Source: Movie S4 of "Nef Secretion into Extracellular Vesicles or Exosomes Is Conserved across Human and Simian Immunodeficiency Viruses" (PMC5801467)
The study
The authors ask whether the Nef proteins of HIV and SIV are found in extracellular vesicles (EVs), using vesicles from cultured human HEK-293 cells transfected with GFP-tagged Nef, and vesicles from the plasma of infected macaques.

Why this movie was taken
It is a control in the physical characterisation of the vesicles. No cells are in view: EVs were collected from the culture supernatant of mock-transfected HEK-293 cells (no Nef, no GFP) by low-speed spins, 0.22 µm filtration and PEG precipitation, diluted in PBS and filmed in a ZetaView nanoparticle tracking instrument. Single panel, greyscale: particles suspended in liquid appear as bright spots on a dark field. The instrument counts tracked particles to give concentration and uses their Brownian motion to calculate diameter. Spot brightness is not a marker for any protein. Companion movies show EVs from GFP- and Nef-GFP-transfected cells. 450 frames; the frame interval and scale are not given, and whether an electric field was applied during filming is not stated.

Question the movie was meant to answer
How many particles are in this preparation, how do they move, and what does that motion indicate about their sizes?

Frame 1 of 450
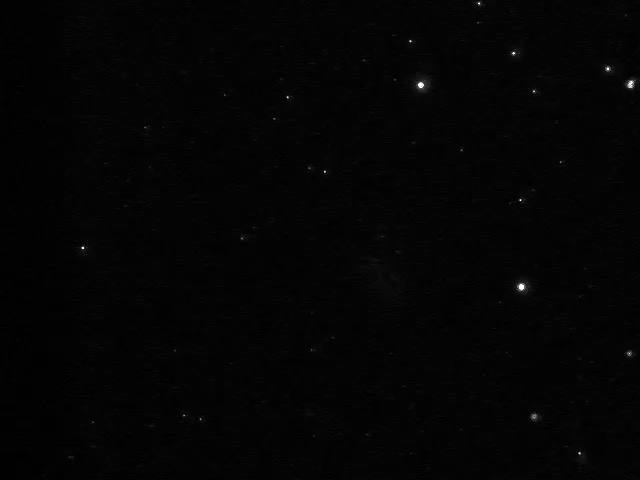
The particles suspended here are material that HEK-293 cells shed into their culture medium. Cells normally release extracellular vesicles, membrane-bound packets of cytosol, either by budding from the plasma membrane or when multivesicular endosomes fuse with it and release exosomes. These donors were mock-transfected, so the sample shows the background without Nef or GFP. PEG can also bring down protein aggregates and serum lipoproteins, and nothing here tells those from true vesicles.

In PBS the particles have no motor; water molecules jostle them, and by the Stokes-Einstein relation smaller particles diffuse faster. Tracking will therefore test how far each wanders, provided any shared drift is subtracted.

At the start the suspension is dilute and mixed: roughly two to three dozen particles stand out, well separated, with fainter ones near the detection limit. Two are far brighter than the rest. Unlabelled particles presumably show up by scattered light, which rises steeply with diameter, so these two are probably large vesicles or clumps, perhaps formed by PEG after the 0.22 µm filtration. Their glare exaggerates their size, and a few broader, mottled or ringed spots probably lie out of focus. One frame cannot yet reveal motion or diameter.

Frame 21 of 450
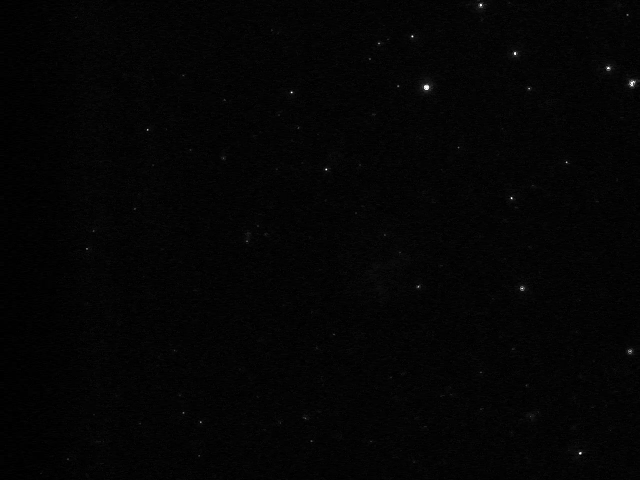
The suspended particles are diffusing independently, with little sign of bulk flow or electrophoresis. Neighbours take small steps in unrelated directions: one of the two brightest moves one way while a fainter particle nearby goes nearly the opposite way, and others barely shift. A shared flow would carry them together, so the average drift looks small here.

Particles also diffuse along the viewing axis, which makes the count a sample of an exchanging population. One faint particle near the second bright one becomes visible early and persists, while the mottled one fades. The second bright particle brightens briefly, then drops late to a dim ringed spot after hardly moving sideways. It has probably slipped out of focus or toward the edge of the illumination, though rotation of an irregular clump could contribute.

My earlier size guess from brightness therefore needs caution: the other bright particle moved as far as many dim ones, although one displacement cannot give a diameter.

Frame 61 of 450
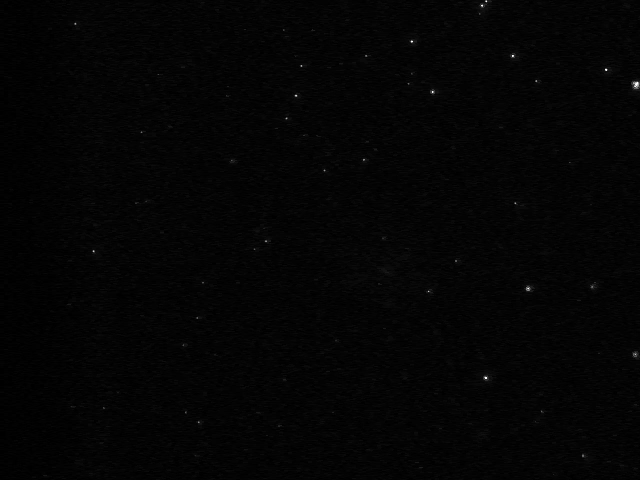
The suspended particles keep diffusing, but the longer interval reveals a weak shared motion that my earlier note judged too small to matter. About two thirds of the traceable particles end farther along the same sideways direction, though many moved the other way, so random steps ride on a slow drift. This type of instrument normally records without an applied flow (PMC11080698), so convection, slight leakage in the cell or an applied field could be responsible; the movie cannot say which. Left uncorrected, drift would make particles seem faster and therefore smaller.

Exchange in depth continues. A particle in the lower half brightens over about twenty frames while moving only a little, probably diffusing into the focal plane or light sheet. The brightest loses more than half of its light over the last ten frames or so, which makes brightness a poor guide to size. The second bright particle instead fades, flares for a frame or two, fades again and partly recovers, while its neighbours do not flare with it. It also ends clearly farther along the drift, so it is carried by the liquid. That strengthens the case for a free, tumbling, irregular clump, though repeated axial excursions remain possible.

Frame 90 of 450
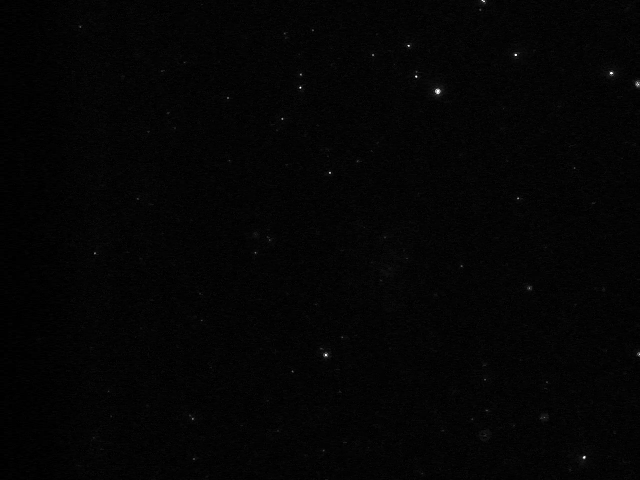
The suspended particles continue their individual random walks on a weak drift. About two thirds of traceable particles end displaced the same way sideways, most of the rest have gone the other way, and vertical steps remain mixed.

The mobility contrast is now clearer. One bright particle near the top edge jogs back and forth, while the flickering one, in the lower half, wanders far less: since frame 1 it has diffused at about a quarter of the typical particle's rate. If both are free spheres, that makes it roughly four times the typical diameter. It ends close to where it stood at frame 61, but the drift had already carried it along, so a tether is unlikely and its random steps have probably offset the drift here. It flares, dims, partly recovers and dims again in place, so a wobbling clump remains plausible.

Exchange in depth also works both ways. The particle that had brightened earlier fades over about ten frames, another emerges from near invisibility in the lower centre, and two appear as faint rings, probably out of focus. The particle that was brightest at the start fades further, then recovers most of its light within about ten frames while following one continuous track, so counts depend on when particles are detectable.

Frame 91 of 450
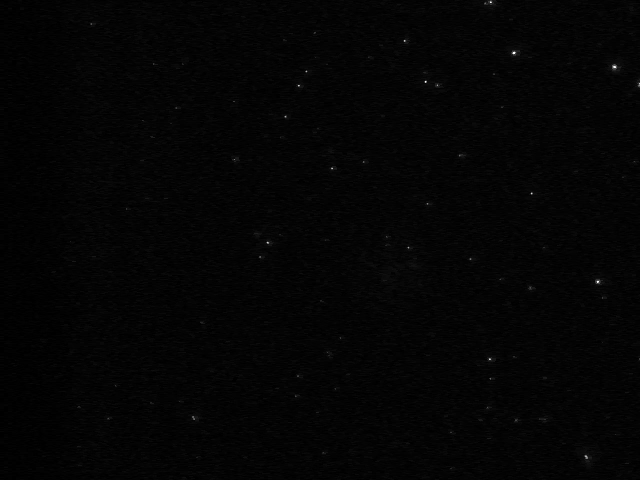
The particles have probably gone on diffusing through a break in the recording, because this single-frame step shows changes that earlier took many frames. Most still have a likely match nearby, so the same volume seems to be in view after a short pause rather than a new one. Among these matches, several have shifted markedly, mostly the same way sideways, while others have barely moved or gone slightly back, as expected for random walks on the weak drift.

Exchange in depth is also evident. The brightest particle leaves only a dim spot near its old place, and the flickering one is faint but hardly displaced. Meanwhile a bright particle appears in the right half where only faint ones lay, and several dim ones emerge lower down. The light-scattering population has therefore partly turned over.

Linking tracks across this gap as one time step would overstate diffusion and make particles seem too small.

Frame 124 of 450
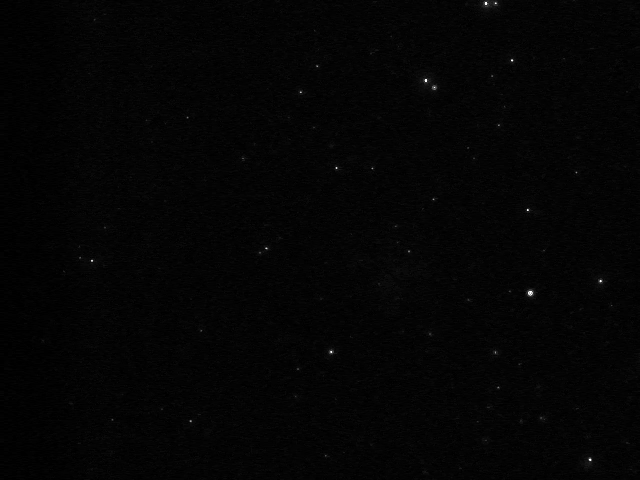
The suspended particles keep diffusing independently on the same sideways drift as before: about 60% of traceable particles end along it and fewer than 30% against it, while a slight downward tendency is added. One in the right half descends steadily and farther than its neighbours, which a run of random steps on that tendency could explain. A drift that keeps its direction across the recording pause fits a slow persistent flow or a steady field; the movie cannot separate these.

The flickering particle brightens weakly, fades, then flares within a few frames to the brightest in view, after barely moving sideways. Nearby particles do not flare, so illumination is not the cause; a tumbling clump or axial motion remains possible. Its mottled, ringed disc is probably a diffraction pattern, not a membrane outline.

Exchange in depth continues: a bright particle near the right edge fades out, while others emerge at far left and low centre. Two upper neighbours stay close but shift relative to each other, one sharp and one ringed, so they probably lie at different depths rather than stuck together.

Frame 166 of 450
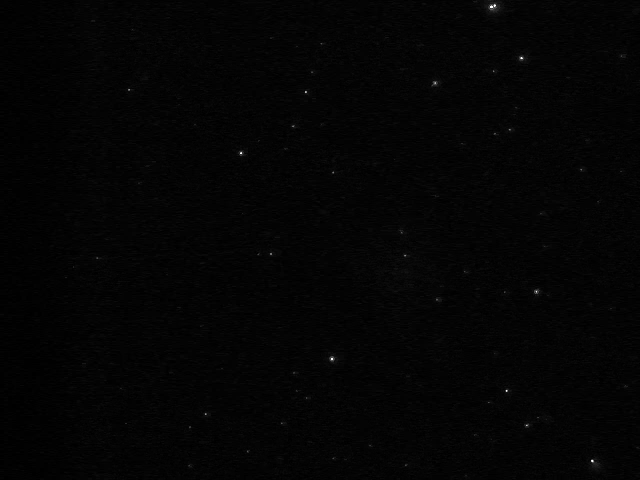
The particles go on diffusing, and most traceable ones again end displaced the same way sideways, with a slight downward tendency, so the shared drift continues. The flickering particle creeps along with it, as a free particle would. Its flare collapses to a dim ringed spot within a few frames with hardly any sideways movement, then partly recovers. For such a slow particle, that change seems too quick for axial diffusion alone, so a tumbling clump is still the better guess.

Two pairs of neighbours also converge. The pair at the top edge closes to near contact, while the sharp member of the other upper pair fades, then merges with its ringed neighbour. Chance overlap at different depths is likelier than true aggregation, but it could still lower the count or swap tracks.

Exchange in depth continues: two particles on the right fade out, while one at upper left that had been faint for some seventy frames brightens severalfold within about six frames, almost in place.

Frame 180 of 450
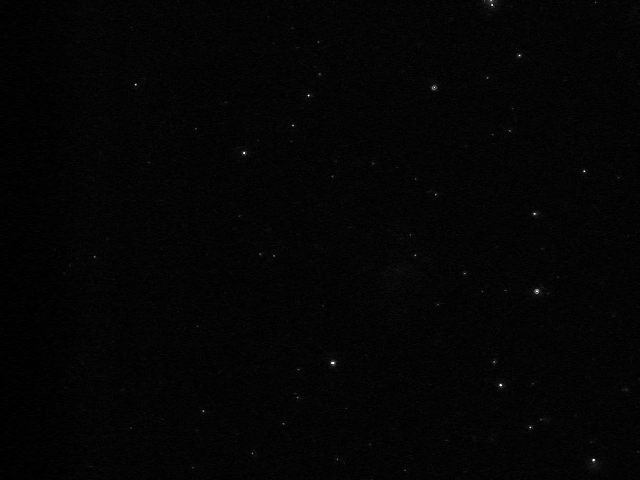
The particles keep diffusing, now with little common direction: traceable ones step both ways sideways, with a slight downward bias, and some faint central ones move farther than most bright particles. Fourteen frames are too few for the weak drift to stand out from random steps, so it need not have stopped. The flickering particle stays almost in place over this interval too, although it has been carried well along the drift since the movie began.

That particle dims until barely visible, recovers, flares and drops back to a ringed spot, all within fourteen frames. Free diffusion is equally strong in every direction, so large axial excursions with almost no sideways movement are unlikely. A tumbling, irregular clump is still the best explanation, though vertical flow is possible.

At the top edge, the near-touching pair overlaps and then separates, one spot reaching the edge of view. They had not stuck, supporting chance overlap. The other upper pair remains a single ringed spot, so its merger is unresolved. Two faint particles on the right brighten with small displacements, probably by entering focus.

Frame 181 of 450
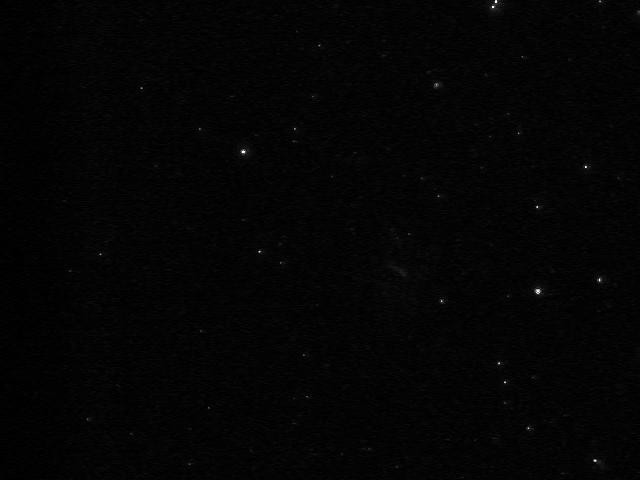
The particles have probably gone on diffusing through another unrecorded pause, since this single-frame step again contains changes that normally take many frames. It comes exactly 90 frames after the last such jump, so the movie is probably joined from short 90-frame recordings of about the same volume. Most particles still have a likely partner nearby, and most of these have shifted the same way sideways, with mixed vertical steps, so the weak drift appears to have persisted through the pause.

The flickering particle barely moves and is bright again, and the bright upper-left one also stays almost in place. One displacement cannot show that the second is slow as well: a freely diffusing particle whose random steps happen to offset the drift would look the same.

The brightest particle in the lower centre has no equally bright partner now, while a bright one appears near the right edge, so the detectable population has again partly turned over. Sizing should treat each segment separately.

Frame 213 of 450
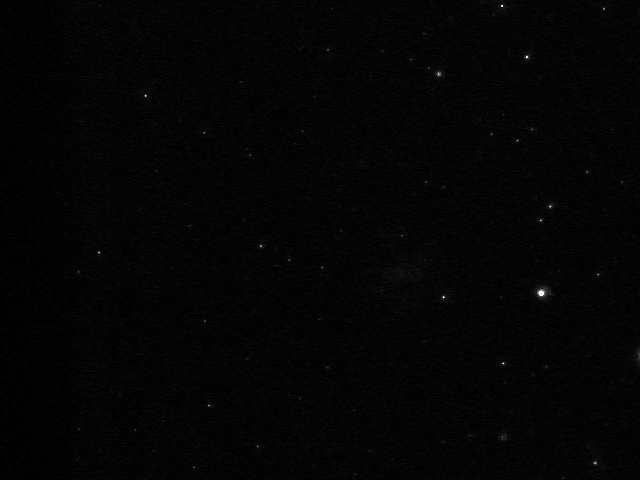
The suspended particles keep diffusing on the weak drift: most traceable ones end displaced the same way sideways, a few slightly the other way, and vertical steps are mixed. One in the right half travels much farther than the flickering particle below it, a spread expected of mixed sizes and random walks.

The flickering particle again creeps with the drift, so it is probably free. It drops to a dim ringed spot, recovers within about six frames, then becomes the brightest in view. Rotational diffusion slows with the cube of diameter, so a tumbling clump could flicker this fast only if it is still fairly small; the unstated frame interval prevents a test.

The bright upper-left particle, steady until now, fades abruptly to a faint smudge with little movement. Sudden dimming is therefore not peculiar to the flickering one, and leaving the light sheet is a plausible cause here.

Exchange in depth continues: an upper-right particle brightens, another emerges near the fast mover, and two lower ones are lost.

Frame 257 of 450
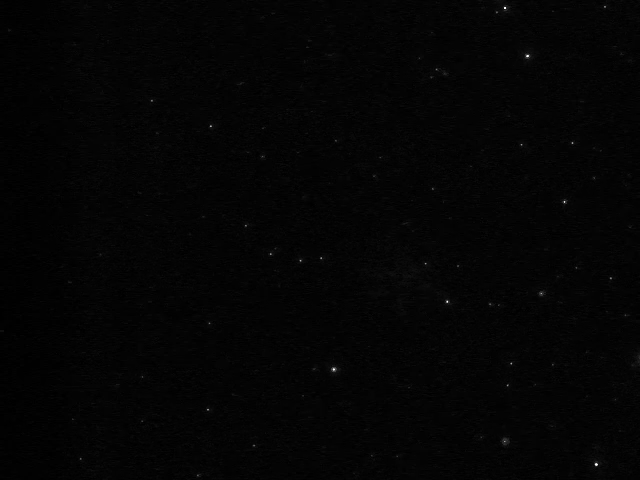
The particles keep diffusing on a weak drift that stands out clearly over this longer interval: about four fifths of traceable particles end along it. Several lower-left ones barely move or go slightly back, and the flickering particle and three other conspicuous ones, at upper right and near the bottom, also hardly move. Large size alone would not spare them a common flow; slower fluid, random steps or, if a field is on, different surface charge could.

The flickering particle gives no reason to revive a tether, because its small displacement is within what its random steps could cancel against the drift. It dims by about frame 224, then flares and fades repeatedly, with bright phases near frames 230, 236 and 250 to 253, before dropping to a dim ringed spot. Such changes within a few frames fit changing orientation better than a slow passage through the light sheet. The upper particle that faded stays dim instead, with only a brief partial recovery, consistent with leaving the light sheet.

A lower-centre particle brightens from near invisibility almost in place, probably entering focus. Beside the flickering one, two dim particles nearly meet and separate again, so they did not stick.

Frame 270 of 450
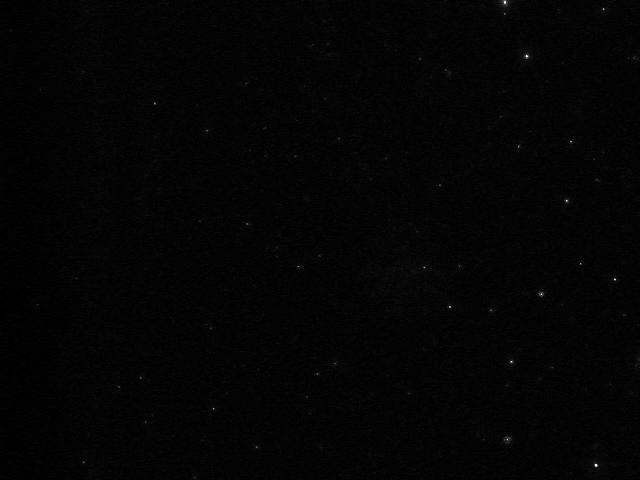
The particles keep diffusing with only a slight common direction: steps are mixed both ways over this short interval, with a small excess along the earlier drift. Several traceable lower-left particles, which earlier lagged, now end a little way along it. Thirteen frames are too few to tell whether the fluid there is slower, because random steps exceed the drift.

Exchange in depth works both ways. The lower-centre particle that had come into view fades over about ten frames to a faint spot while moving only slightly, probably leaving the focus or light sheet. At lower right, one of two neighbours brightens overall while the other brightens and then nearly vanishes, so illumination of the whole field is not the cause.

The flickering particle stays dim, then flares modestly within about two frames without moving. A second ringed particle near the bottom also brightens and dims almost in place, so fluctuation is not unique to one object; both could be tumbling clumps. The two dim particles that had separated approach again and one is lost, leaving overlap or fading unresolved.

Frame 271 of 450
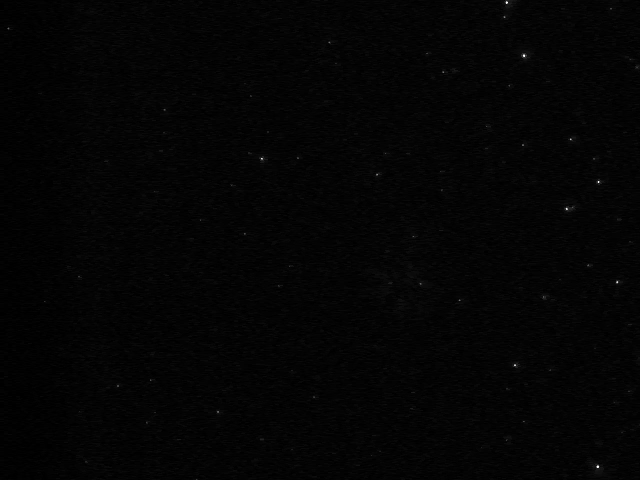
The particles have probably gone on diffusing through a third unrecorded pause, since a jump recurs exactly 90 frames after the last one. That supports my reading of the movie as short recordings joined end to end. Most bright particles keep a likely partner nearby, so much the same volume is still in view, but matches among the faint ones are often ambiguous.

About twice as many partners have shifted along the earlier drift as against it, so the drift has run on through the pause. The flickering particle has shifted slightly, much as two bright neighbours did, as expected for a free particle carried by local flow. One bright upper particle moves slightly the other way, and another on the right mainly descends; random steps during the pause are enough to explain both.

Exchange in depth has altered the detectable population. A faint smudge near the right edge has a bright successor almost in place, probably the same particle entering focus, and a bright one stands out at upper left. The flickering and lower ringed particles are dim, but across the gap the speed of their fading is unknown.

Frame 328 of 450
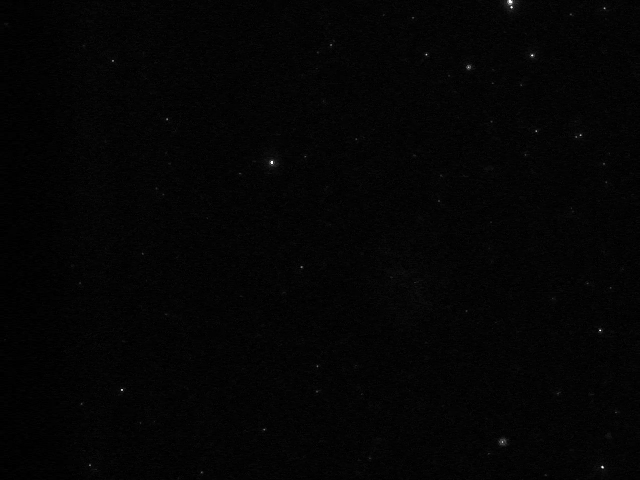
The particles keep diffusing on a weak drift, which about three quarters of traceable ones follow. The bright upper-left particle, two at upper right and the flickering one all end shifted the same way sideways, while those at lower left and lower right shift less. The flickering particle brightens and fades again as it travels with its neighbours, so it is free rather than tethered. The lower ringed particle also brightens but ends slightly the other way, so it may be in different local flow or have random steps that offset the drift.

Net displacement alone is a poor guide to mobility. A dim central particle ends close to its starting place after forty frames, then fades, while the bright upper-left one travels farther, yet step by step the two diffuse at about the same rate. Particles of similar hydrodynamic size can therefore differ severalfold in brightness, through depth or refractive index. The upper-left one brightens within ten frames and stays bright, which fits entry into the light sheet better than tumbling.

Exchange continues: several right-hand particles fade out, another emerges there, and the ringed upper one grows from a smudge. At the top edge a bright particle enters beside another; their closeness does not show sticking.

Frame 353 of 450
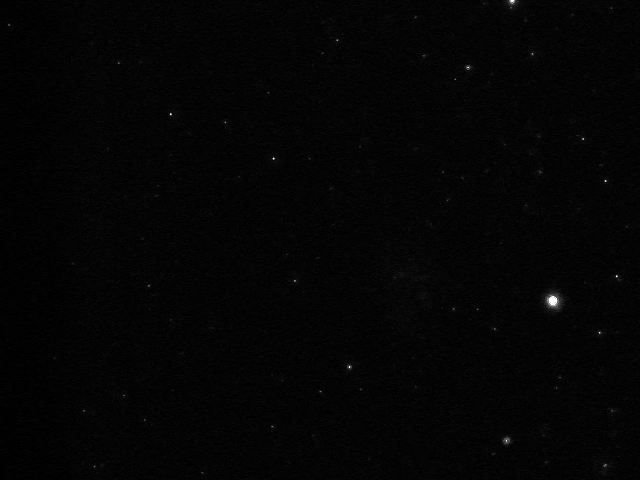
The suspended particles keep diffusing on the weak drift, and the main change is in one particle's scattering. The flickering particle, dim at the start of this interval, is a ringed spot by frame 341, then climbs in jumps, brightening and dimming by up to about twofold from one frame to the next, until it outshines everything in view, having barely moved. Its nearest bright neighbour hardly moves either and does not flare, so a whole-field change in illumination is not the cause. Such scattering suggests a large particle or compact clump, though its saturated disc is not its true diameter. Changes of orientation could produce the frame-to-frame jumps, while the steady climb beneath them suggests that it is also moving into brighter illumination or focus.

Many left-hand particles shift the same way sideways, while a central one descends and goes the other way, so drift and random steps still mix.

Exchange in depth continues: the bright upper-left particle dims to a sharp spot, and another emerges in the lower centre within a few frames. At the top edge, one member of the close pair fades as the other reaches the boundary, leaving sticking unresolved.

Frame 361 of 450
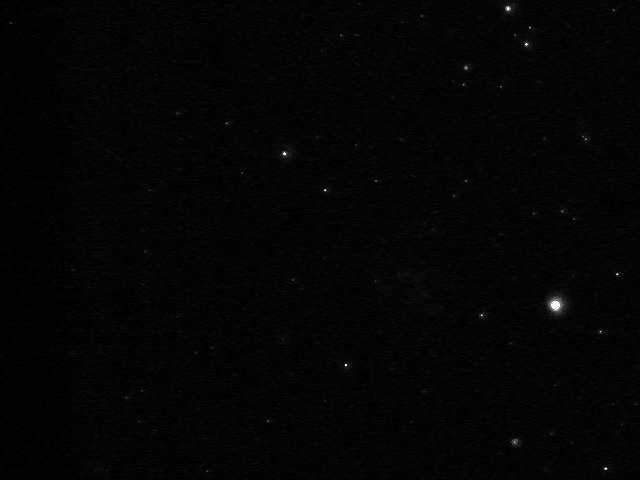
The particles diffuse with only small steps up to frame 360, then have probably gone on through a fourth unrecorded pause, again 90 frames after the last. That strengthens the reading of five joined 90-frame recordings. Across this gap individual partners scatter: the bright upper-left and lower ringed particles go one way sideways, a few others go slightly back, and several hardly move. Over all likely partners, though, about twice as many have moved along the earlier drift as against it, so the same weak drift has persisted beneath the random steps.

Before the gap, the flickering particle shrinks in brightness, recovers, dips and rises again within seven frames, almost in place, while its lower-centre neighbour stays fairly steady. Full tumbling may be unnecessary: in a large clump, a small rotation could change how light scattered from its parts interferes.

The top-edge particle is now fully in view, and bright particles appear near it and in the centre, so the countable population has again partly turned over.

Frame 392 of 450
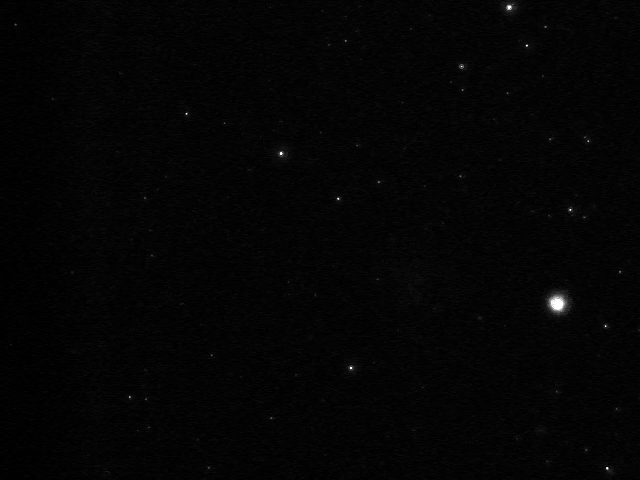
The particles keep diffusing at unequal rates on the usual weak drift, which about 70% of traceable ones follow. The bright upper-left particle, its faint neighbour and the ringed upper one go slightly back. The dimmer central particle below first descends, then travels sideways farther than any other bright one. Step by step, however, it diffuses about as fast as the upper-left one, so its extra displacement is a favourable run of random steps on the drift and not evidence of a smaller diameter.

The flickering particle no longer collapses to a ringed spot: throughout, it stays by far the brightest, having barely moved, and on average scatters well over ten times as much light as in its dim phase before frame 341. It still flickers strongly, changing more than twofold within a few frames. A new average level with continued flicker suggests two causes together: changing orientation, and a position now deeper in the light sheet. Saturation means the true brightness is higher still.

Exchange in depth continues: the lower ringed particle fades almost in place within about fifteen frames, the faint one left of the flickering particle also dims, and others emerge at upper left and near the right edge.

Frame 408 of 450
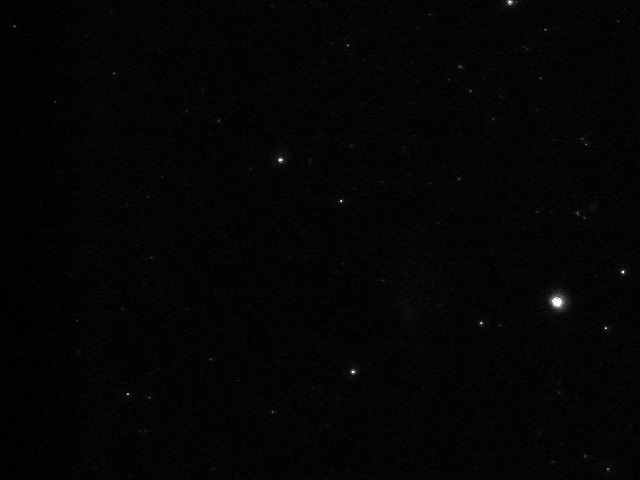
The particles keep diffusing with only a slight common direction over this short interval. The bright upper-left particle, the lower-centre one and the flickering particle's left neighbour descend, while the top-edge particle rises to the boundary. Sideways steps are small and mixed, so random motion nearly hides the drift.

The flickering particle reaches its brightest at frame 397, loses more than half of its light in the next frame, recovers most of the loss one frame later and goes on fluctuating, almost in place. It remains by far the brightest, without collapsing to a ringed spot. The bright particles on either side brighten over the same interval without following these swings, so whole-field illumination is not the cause. A change within one frame is too quick for so slow a particle to leave the light sheet by diffusion, so a slight rotation of a large clump fits better.

Exchange in depth goes both ways: the ringed upper particle and an upper-left one fade with little displacement, while the flickering particle's left neighbour and one near the right edge brighten. The number of conspicuous particles stays about the same, so losses and gains nearly balance.

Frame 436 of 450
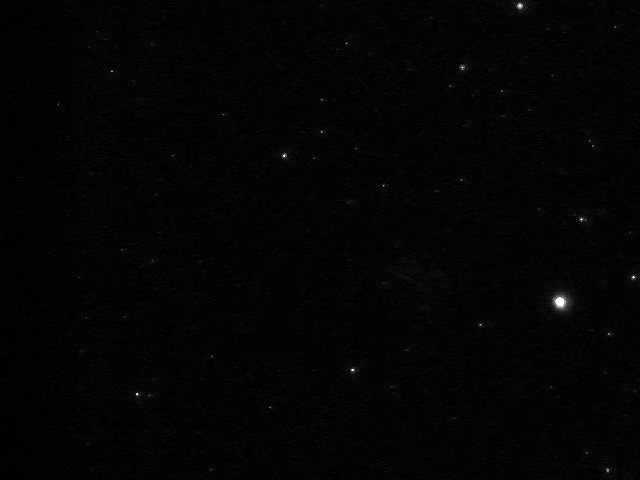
The particles keep diffusing, and over this longer interval the weak sideways drift is plain again, with about 70% of traceable particles following it. The top-edge, right-edge and lower-left particles travel clearly along it and the flickering one only slightly, while the lower-centre particle and the flickering one's left neighbour hardly move.

Exchange in depth now brings particles back: the ringed upper one, which faded earlier, brightens again almost in place, and one above and right of the flickering particle emerges from a smudge. Losses continue too, with the central particle fading in the last few frames. This supports movement through the detection depth rather than destruction.

The flickering particle is relatively dim from about frame 411, falls to a low at 417 and doubles in brightness in the next frame without collapsing, so slight rotation still fits best.

At upper right, two faint particles drift together while their orientation swings and their separation varies about twofold. They have stayed within two or three spot widths of each other since about frame 284, across a recording pause, whereas earlier close pairs parted or merged. A loose, flexible link is therefore plausible, although two slow independent particles could still stay close by chance.

